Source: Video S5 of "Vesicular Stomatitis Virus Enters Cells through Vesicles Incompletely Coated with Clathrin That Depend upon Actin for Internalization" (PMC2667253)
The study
The authors film single vesicular stomatitis virus (VSV) particles on living BSC-1 cells (monkey kidney line) and compare clathrin-coated structures with and without virus, using fluorescently tagged parts of the endocytic and actin machinery.

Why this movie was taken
It looks at auxilin, a cofactor of the ATPase Hsc70 in clathrin disassembly. The cell co-expresses tomato-tagged clathrin light chain (tom-LCa, red) and eGFP-auxilin1 (green); virus particles carry Alexa Fluor 647 (blue). No drug treatment is mentioned. Left panel: overlay of the three channels. Right panel: the auxilin1 channel alone, in grey. According to the caption, a circle marks the position of the virus particle of interest in both panels; it is not evident in the first and last frames. Spinning disc confocal, on live cells at 37°C. One image every 2 s; the printed clock runs from 00:00:00 to 00:03:38. No scale bar is given.

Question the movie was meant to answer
How do the clathrin and auxilin1 signals at the position of a virus particle behave over time, and how do they relate to each other and to the particle?

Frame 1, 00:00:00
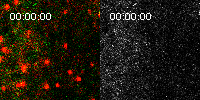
The plasma membrane of this BSC-1 cell carries many separate clathrin assemblies, seen as compact tom-LCa spots. From other work, adaptors and clathrin build a coat that bends the membrane inward, and dynamin then cuts the neck. Auxilin arrives mostly in a short burst around or just after scission; its J domain brings Hsc70 to the lattice, and ATP hydrolysis pulls the triskelions apart for reuse. An auxilin burst followed by clathrin loss is therefore a useful sign that a coated vesicle has pinched off. VSV tests this machinery with a bullet-shaped cargo of about 70 by 200 nm, larger than a typical coated vesicle can hold. The question is whether a coat carrying a virion still gets auxilin, and when.

At time zero the clathrin spots differ in brightness, as expected if they are at different stages or of different sizes; one still image cannot tell these apart. Auxilin1 is mostly a diffuse, grainy signal, stronger on one side, probably because the cytoplasm is thicker there. Only one clathrin spot, cut by the edge of the field, carries a brighter auxilin1 focus; the others show none, so most coats are not being uncoated at this moment. I cannot identify a virus particle: the few faint Alexa 647 specks are no more than noise, so virus-linked coat assembly has yet to be shown.

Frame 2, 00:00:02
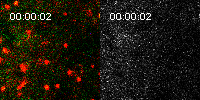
The membrane's clathrin coats are essentially unchanged over these 2 s: the same tom-LCa spots stay in place, with only small shifts in outline and brightness. The paired assemblies look more obliquely stretched, but one frame cannot separate coat movement from noise. Such stability is expected, since in other work coats take tens of seconds to grow, whereas uncoating takes only several seconds.

The fine auxilin1 grain rearranges completely between frames, so most of it is probably detector noise over a diffuse cytosolic pool rather than auxilin bound to lattices. The exception is the clathrin-positive spot at the edge of the field, whose auxilin1 focus persists in both frames. It may be a coat being uncoated, but it is cut off by the border, and neither its start nor any clathrin loss is seen.

The isolated Alexa 647 specks do not persist, so no virion can yet be identified.

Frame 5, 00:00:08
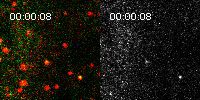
Several coats without a detectable virion are now recruiting auxilin1, and at least one appears to have finished uncoating. Near the top border, one of two neighbouring clathrin spots gains a faint auxilin1 focus at 4 s and a bright one at 6 s, as its tom-LCa dims. By 8 s both signals are gone while the neighbour remains. This order fits auxilin and Hsc70 dismantling a newly pinched-off vesicle, although departure from the focal plane could add to the loss.

Two other coats are at an earlier stage. One carries a modest auxilin1 focus at 6 and 8 s, while another acquires a sharp focus only at 8 s; both keep their clathrin, so uncoating is only predicted. Differing onsets suggest that each coat triggers recruitment locally, probably at scission, rather than responding to a cell-wide signal.

The border focus noted earlier has lost its auxilin1, consistent with a short burst. No Alexa 647 speck persists, so these serve as virus-free comparisons.

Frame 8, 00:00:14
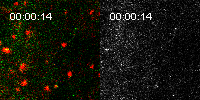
Both coats caught recruiting auxilin1 at 8 s have now been dismantled, as predicted. The central coat loses its auxilin1 focus as tom-LCa fades, dims at 12 s and is only a trace at 14 s. The coat with the sharp focus goes faster: auxilin1 weakens at 10 s while clathrin is still present, and both are gone by 12 s. Auxilin1 therefore peaks before clathrin is fully lost, as expected if a brief visit recruits Hsc70, which then strips the lattice within seconds.

The process is starting again elsewhere. The smaller coat of the lower pair gains auxilin1 at 12 s and keeps it at 14 s as its clathrin dims; the large coat near the left edge shows a focus only at 14 s, with clathrin intact.

Alexa 647 now gives its first coherent signal, a short streak beside a coat at 12 s that is absent at 14 s. It is probably an unbound virion diffusing past during the exposure, not a captured one.

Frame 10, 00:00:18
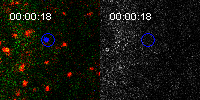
A virion has now reached the cell, but it has not yet engaged the endocytic machinery. The circled Alexa 647 particle appears at 16 s and by 18 s has moved about two coat-widths. Neither tom-LCa nor auxilin1 forms a focus at it, so no coat is visible around it. It is probably bound loosely and sliding on the membrane, or still diffusing just above it; two positions cannot distinguish these. The diffuse Alexa 647 patch beside it at 16 s may be the same virion moving during exposure or a second one.

Virus-free coats continue cycling. The smaller coat of the lower pair has lost both auxilin1 and clathrin by 16 s, completing its uncoating. The large left-edge coat still carries auxilin1 at 18 s with most clathrin intact, perhaps because only part of a larger assembly has budded. A faint clathrin spot below the virion strengthens without auxilin1, probably coat growth; if it is the trace left by the central coat, that site is being reused or was incompletely stripped.

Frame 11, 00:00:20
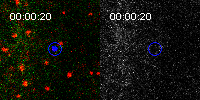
The virion is still travelling over the cell surface and has not been captured. It moves about two coat-widths again in 2 s, as far as in the previous interval, which favours diffusion just above the membrane or a loose, mobile attachment over firm binding. The step brings it next to an existing clathrin coat, but the tom-LCa and Alexa 647 signals lie side by side rather than overlapping. Auxilin1 forms no focus at the particle, as expected where there is no coat to dismantle. This proximity may be chance; capture would require the virion to stop and clathrin to build up at its position.

The large left-edge coat has lost its auxilin1 focus, along with the part of its clathrin where that focus sat, while the rest remains. This supports my guess that only part of a larger assembly budded and was uncoated. The spot I thought was growing below the virion's earlier position persists without auxilin1.

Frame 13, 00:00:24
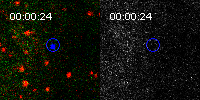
The virion has probably become more restrained, but it is still uncoated. Its steps shrink to about one coat-width per 2 s, and the second largely reverses the first, leaving it near its 20 s position. This suggests a looser search giving way to attachment, perhaps tethered to membrane receptors, though three positions cannot exclude random diffusion. Neither tom-LCa nor auxilin1 builds up at the particle.

The clathrin spot beside it at 20 s is gone by 22 s, so its proximity was not capture. A faint auxilin1 signal lies on that spot at 20 s as its clathrin starts to dim, and the loss within 2 s is as fast as in virus-free coats that uncoat. It may therefore have been a virus-free vesicle caught late in uncoating, although the signal is close to noise and departure from focus remains possible.

Elsewhere, the coat at the right edge gains auxilin1 at 22 s and dims by 24 s, probably beginning to uncoat. The left coat of the upper pair dims by 24 s, with only a weak auxilin1 signal that is hard to separate from the cytosolic background; one dim frame does not show uncoating. A faint clathrin spot below this pair persists for two frames, possibly a new coat.

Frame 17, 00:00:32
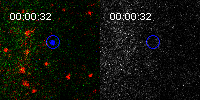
The virion remains confined near its 20-24 s position without a coat. Its steps stay at or below about one coat-width, and although it drifts in one direction from 26 to 32 s, it ends about one coat-width from where it stood at 24 s. This strengthens the case for attachment to a mobile membrane component, but not for capture: neither tom-LCa nor auxilin1 forms a focus at the particle.

Virus-free coats show again that the machinery is active nearby. The top-border coat gains auxilin1 at 26 s and is gone by 30 s. Three more recruit it at 28 s: the smallest is stripped within 2 s, while the large coat below and to the side of the virion holds auxilin1 through 30 s and keeps reduced clathrin at 32 s. The third also dims without vanishing. Larger assemblies may be only partly released, or uncoating may be incomplete. In the upper pair, the left coat brightens again at 26 s and is gone at 28 s without a clear auxilin1 burst; the remaining coat dims at 30 s but recovers by 32 s, so it did not uncoat.

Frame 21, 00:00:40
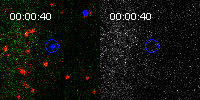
The virion of interest is still bound but uncaptured, and its movement is slowing. Its steps stay below one coat-width, and over 8 s it drifts less than one coat-width overall, as expected for a particle held by slowly diffusing or partly confined receptors. Neither tom-LCa nor auxilin1 builds up at it, so binding alone has not yet produced a coat at this virion.

A second, bright Alexa 647 particle appears at 40 s against the clathrin spot near the upper right. That spot was there before the particle, so this coat did not assemble in response to it. A chance encounter is likely; whether the particle stays will tell.

Elsewhere, the weak arm of the upper pair strengthens into a distinct spot by 38-40 s, probably coat growth. The lower coat that recruited auxilin1 at 28 s keeps shrinking and is only a diffuse trace by 36 s, so its clathrin was lost over about 8 s, slower than in the small coats. The large coat that kept reduced clathrin after its auxilin1 visit persists, consistent with partial release.

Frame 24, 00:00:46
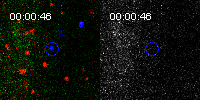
The second virion has left the pre-existing coat and may now be engaging clathrin at a new site. It jumps more than two coat-widths between 40 and 42 s, leaving that faint clathrin spot behind, which settles the earlier contact as a chance encounter. It then nearly stops through 46 s, with a small tom-LCa signal overlapping its edge in all three frames. No clear clathrin was there at 40 s, so a coat may be starting where the virion stopped. Spectral bleed-through from such a bright particle remains possible, and only growth of the signal would show real assembly.

The circled virion remains bound and uncoated, moving less than half a coat-width per step, with no tom-LCa or auxilin1 focus. The faint Alexa 647 streak between the two at 46 s is probably another virion diffusing past.

The right-edge coat fades by 46 s without visible auxilin1, so its uncoating is unproven. No coat recruits auxilin1 convincingly in this interval.

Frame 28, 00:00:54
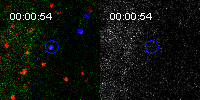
The circled virion may now be starting to acquire a clathrin coat. It has barely moved since 46 s, and after only stray tom-LCa specks at 48 and 52 s, a small tom-LCa spot overlaps it at 54 s. No coat lay there beforehand, so this would be new assembly beneath a bound particle rather than its capture by an existing pit. One frame is not enough; steady growth over the next tens of seconds would establish it. Auxilin1 forms no focus there, as expected early in assembly.

The second virion's case weakens: it holds still through 52 s, then shifts more than one coat-width, and its tom-LCa signal moves with it but to the opposite edge. A fixed coat would have stayed behind, so this may be bleed-through or a small mobile assembly. A third virion appears nearby at 54 s.

A virus-free coat near the lower border shows a sharp auxilin1 burst at 50 s and loses its clathrin by 52 s, so uncoating remains fast in this cell.

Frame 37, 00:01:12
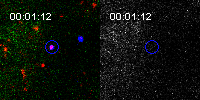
The circled virion is now acquiring its own clathrin coat. The tom-LCa signal first seen at 54 s stays with the nearly immobile particle and, through some flicker, strengthens into a compact overlapping spot by 72 s. Gradual growth over 18 s at a site without an earlier coat fits triskelions assembling around a bound virion, rather than the virion dropping into an existing pit; it also runs against the overall bleaching of tom-LCa, so it is real recruitment. Auxilin1 still forms no lasting focus there, as expected if the coat is incomplete and attached to the membrane.

The second virion serves as a control: it shifts once more by 56 s, then stays put, but its tom-LCa remains a weak trace at one edge. An equally bright particle without comparable clathrin signal makes bleed-through an unlikely explanation for the circled one.

Virus-free uncoating continues: the coat between the virion and the left edge shows a sharp auxilin1 burst at 58 s, fading at 60 s as its clathrin dims, and both are gone by 62 s. The lower central coat gains a weaker auxilin1 focus at 56-58 s as its clathrin falls and is nearly gone at 60 s, so it too was uncoated.

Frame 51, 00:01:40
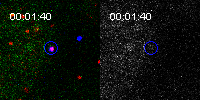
The circled virion keeps its clathrin coat, which has now persisted about 46 s since its first trace and still shows no sign of disassembly. The tom-LCa spot overlaps the particle throughout and drifts with it by less than one coat-width, so virion and lattice probably move as one unit. Flicker hides any steady growth after about 82 s. No auxilin1 focus forms there, suggesting that the coat has not yet pinched off. Ordinary coats in other work usually finish in roughly 30-60 s; wrapping a large virion probably takes longer.

The second virion loses even its weak tom-LCa trace by 82 s while staying bright, so binding alone does not guarantee a coat, and bleed-through becomes still less likely.

Auxilin1 remains functional nearby: the virus-free coat just below the circled virion acquires a focus at 76 s and is gone by 82 s. Meanwhile, a coat near the lower right emerges and strengthens without auxilin1, as expected for assembly.

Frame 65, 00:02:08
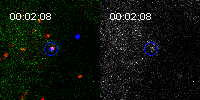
The virion's coat now receives a clear auxilin1 burst and begins to lose clathrin, which marks the switch from assembly to uncoating. The tom-LCa spot stays compact and strong on the nearly immobile particle through 124 s. Auxilin1 rises slightly above background from about 118 s, peaks sharply over the coat at 126 s at about five times the local background, and is already lower at 128 s. The peak comes about 72 s after the first clathrin trace and is only somewhat weaker than the bursts on virus-free coats. Clathrin falls together with it, by about a third between 124 and 128 s and below its earlier flicker, while the virion remains, so stripping starts as auxilin1 arrives. Scission at about this moment is likely from other work, but nothing here reports it.

Virus-free coats follow the same sequence. One on the left shows a strong burst at 106 s and is gone by 110 s; one to the lower left of the virion strengthens from 110 s, carries auxilin1 at 124-126 s and is gone by 128 s, a much shorter life than the virion's coat. The lower-right coat, which grew without auxilin1, gains a focus at 126 s but still has its clathrin at 128 s. Another near the top shows a burst at 104 s and is gone by 110 s. The second virion still has no coat.

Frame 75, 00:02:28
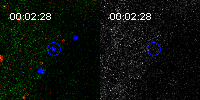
The virion's coat has now been dismantled after its auxilin1 burst. Auxilin1 is close to background by 130-132 s, while tom-LCa falls to about half by 132-134 s, to a trace by 136-138 s and is gone by about 142 s. The Alexa 647 particle stays in view, so clathrin was lost from around it rather than carried out of focus. This order fits auxilin bringing in Hsc70, which keeps stripping the lattice after auxilin1 has fallen below detection. As clathrin goes, the virion becomes restless: its steps grow from less than a tenth of a coat-width per 2 s while coated to about a third by 142-148 s, whereas the second virion does not change. This fits release of a vesicle from the membrane, so scission is likely, but a particle freed on the cell surface could move similarly.

Clathrin loss takes roughly 10 s from the auxilin1 peak, slower than the 4-8 s of several virus-free coats, perhaps because the lattice is larger. The left-side coat, for comparison, shows a sharp auxilin1 burst at 142 s, dims by 144 s and is gone by 148 s. The second virion remains uncoated.

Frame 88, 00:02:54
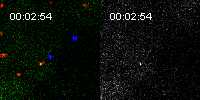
The uncoated virion jitters in place for about 15 s and then starts to travel, as expected if it now sits in a released vesicle. Until about 164 s it stays within about half a coat-width of one spot, but its steps remain several times larger than while it carried clathrin, so the coat or its membrane attachment had been holding it. It then drifts about two coat-widths by 174 s, mostly in one direction, toward the coat below it. Slow transport or chance diffusion could both do this. No clathrin coat reforms on it through 174 s and auxilin1 stays at background. The second virion barely moves, so stage drift is an unlikely explanation.

The virus-free coat below gives a complete comparison: it grows from a faint trace at 148 s to a strong spot by 170 s without a clear auxilin1 focus, then gains a sharp one at 174 s as its clathrin starts to shrink. Another, near the lower border, recruits auxilin1 at 152-154 s and is gone by 156 s. The large Alexa 647 particle seen near the growing coat at 148 s is absent by 152 s, probably only passing.

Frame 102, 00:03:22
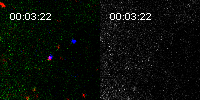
The virion is gathering some clathrin again. Faint tom-LCa overlaps it from about 186-188 s and becomes a compact spot by 202 s, a little under half as bright as its first coat, while the second virion stays uncoated. One reading is that the first coat carried it inside and that it now lies in an endosome bearing a clathrin patch; clathrin coats with other adaptors are known on endosomes (PMC2731173). In another recording of this study, virions that lose their coat after a dynamin burst likewise overlap clathrin again later, with no second dynamin burst, which favours this reading. The alternative is a virion still on the surface after an unproductive first coat, now starting another. Nothing in this movie reports which membrane it sits on. Its position varies by less than a coat-width, so the earlier drift was not sustained transport. Auxilin1 forms no focus there, so this clathrin is not being uncoated.

Virus-free coats keep uncoating: the one below the virion is gone by 178 s, and its lower-left neighbour carries auxilin1 at 184 s and is gone by 188 s. A coat at the upper right holds auxilin1 at 192 and 198 s, then disappears by 202 s. Auxilin is thus still active while the virion regains clathrin.

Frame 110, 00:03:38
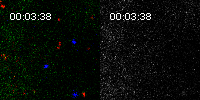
The virion separates from its second clathrin patch, so this patch did not become a lasting coat. The patch is brightest at 204 s, about half the first coat, and by 206-208 s lies increasingly to one side of the particle. By 210 s, what is probably the same particle lies two to three coat-widths away, while a weaker clathrin spot stays near the old site and is gone by 212 s without an auxilin1 focus. The virion then jumps four to five coat-widths and stays still and uncoated to the end. Such rapid steps could be motor-driven transport in an endosome that left its clathrin patch behind, which would fit entry after the 126 s auxilin1 burst, or detachment and rebinding outside. The movie shows one coat assembling, receiving a clear auxilin1 burst and losing its clathrin, but entry itself is inferred.

Virus-free coats still uncoat: one to the lower left flashes auxilin1 at 204 s and is gone by 208 s. The large corner coat carries auxilin1 at 210-212 s, then keeps reduced clathrin, again suggesting partial release.

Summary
Clathrin coats bend the plasma membrane around cargo. From other work, dynamin cuts the neck, then auxilin recruits Hsc70 to strip the lattice. Here, virus-free coats repeatedly show brief auxilin1 bursts with tom-LCa loss within about 4-8 s (for example 50-52 s, 58-62 s, 106-110 s and 174-178 s), so the machinery works throughout.

The circled virion appears at 16 s, moves freely, and becomes confined by about 24 s, probably attached to mobile receptors. It carries no coat until a small tom-LCa spot appears at 54 s, at a site without an earlier coat. This strengthens by 72 s, despite overall bleaching of tom-LCa, and persists past 120 s. Auxilin1 rises slightly from about 118 s, peaks sharply at 126 s at about five times the local background, and is nearly back to background by 130-132 s. Clathrin starts to fall with the burst, is a trace by 136-138 s and gone by about 142 s, while the virion stays and begins to jitter. The particle drifts at 164-174 s, overlaps a weaker clathrin patch at about 186-208 s without auxilin1, then apparently jumps away and ends uncoated.

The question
The movie answers this for one virion. Clathrin gathers after attachment (from 54 s), stays with the virion for about 80 s, and is lost during and after a single auxilin1 burst (peak 126 s; clathrin nearly gone by 136 s). Auxilin1 is therefore late and transient and does not accompany assembly, the same order as in virus-free coats. The Alexa 647 particle outlasts both signals, so clathrin left it rather than the whole structure leaving focus. The delay before capture (38 s) and the coat lifetime (about 80 s) fall within the ranges reported for VSV in BSC-1 cells, 130±125 s and 89±36 s, against 44±19 s for virus-free coats (PMC2947997).

The burst is clear, but it is one event and its peak spans only two frames. Scission and internalization are not reported directly. The virion's increased movement as clathrin is lost fits release of a vesicle, while its later clathrin overlap leaves its location uncertain.

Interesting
1. Attachment alone may not quickly trigger a coat. The circled virion waits about 38 s before acquiring clathrin, while the second, nearly still from 56 s, never gains a lasting coat in about 180 s. Receptor engagement or local lipids may differ, the second may be stuck to the glass, or it may simply need longer, since reported waits vary widely (PMC2947997). Confidence: moderate, with two particles. Test: score many virions with tagged AP-2 and an acid wash.

2. Large coats may be only partly released. Some keep reduced clathrin after an auxilin1 visit (left edge, 14-22 s; coat to the side of the virion, 28-32 s; corner, 210-216 s). Several unresolved pits sharing one site is a good candidate: in another cell type, each uncoating step at such a hot spot has its own auxilin burst, and electron microscopy of BSC-1 membranes found pits but no flat lattices (PMC2731173). Budding from part of a larger assembly is the alternative. Confidence: low to moderate. Test: super-resolution imaging with tagged dynamin.

3. The virion associates with clathrin again at about 186-208 s, then apparently jumps. This could be endosomal clathrin followed by motor transport, or an abortive surface coat followed by detachment. The preceding auxilin1 burst favours the first, as does another recording of this study, where virions overlap clathrin again after a dynamin burst and coat loss. Confidence: moderate for the overlap, low to moderate for its cause. Test: Rab5 and AP-2 markers, a pH-sensitive virus label and nocodazole.

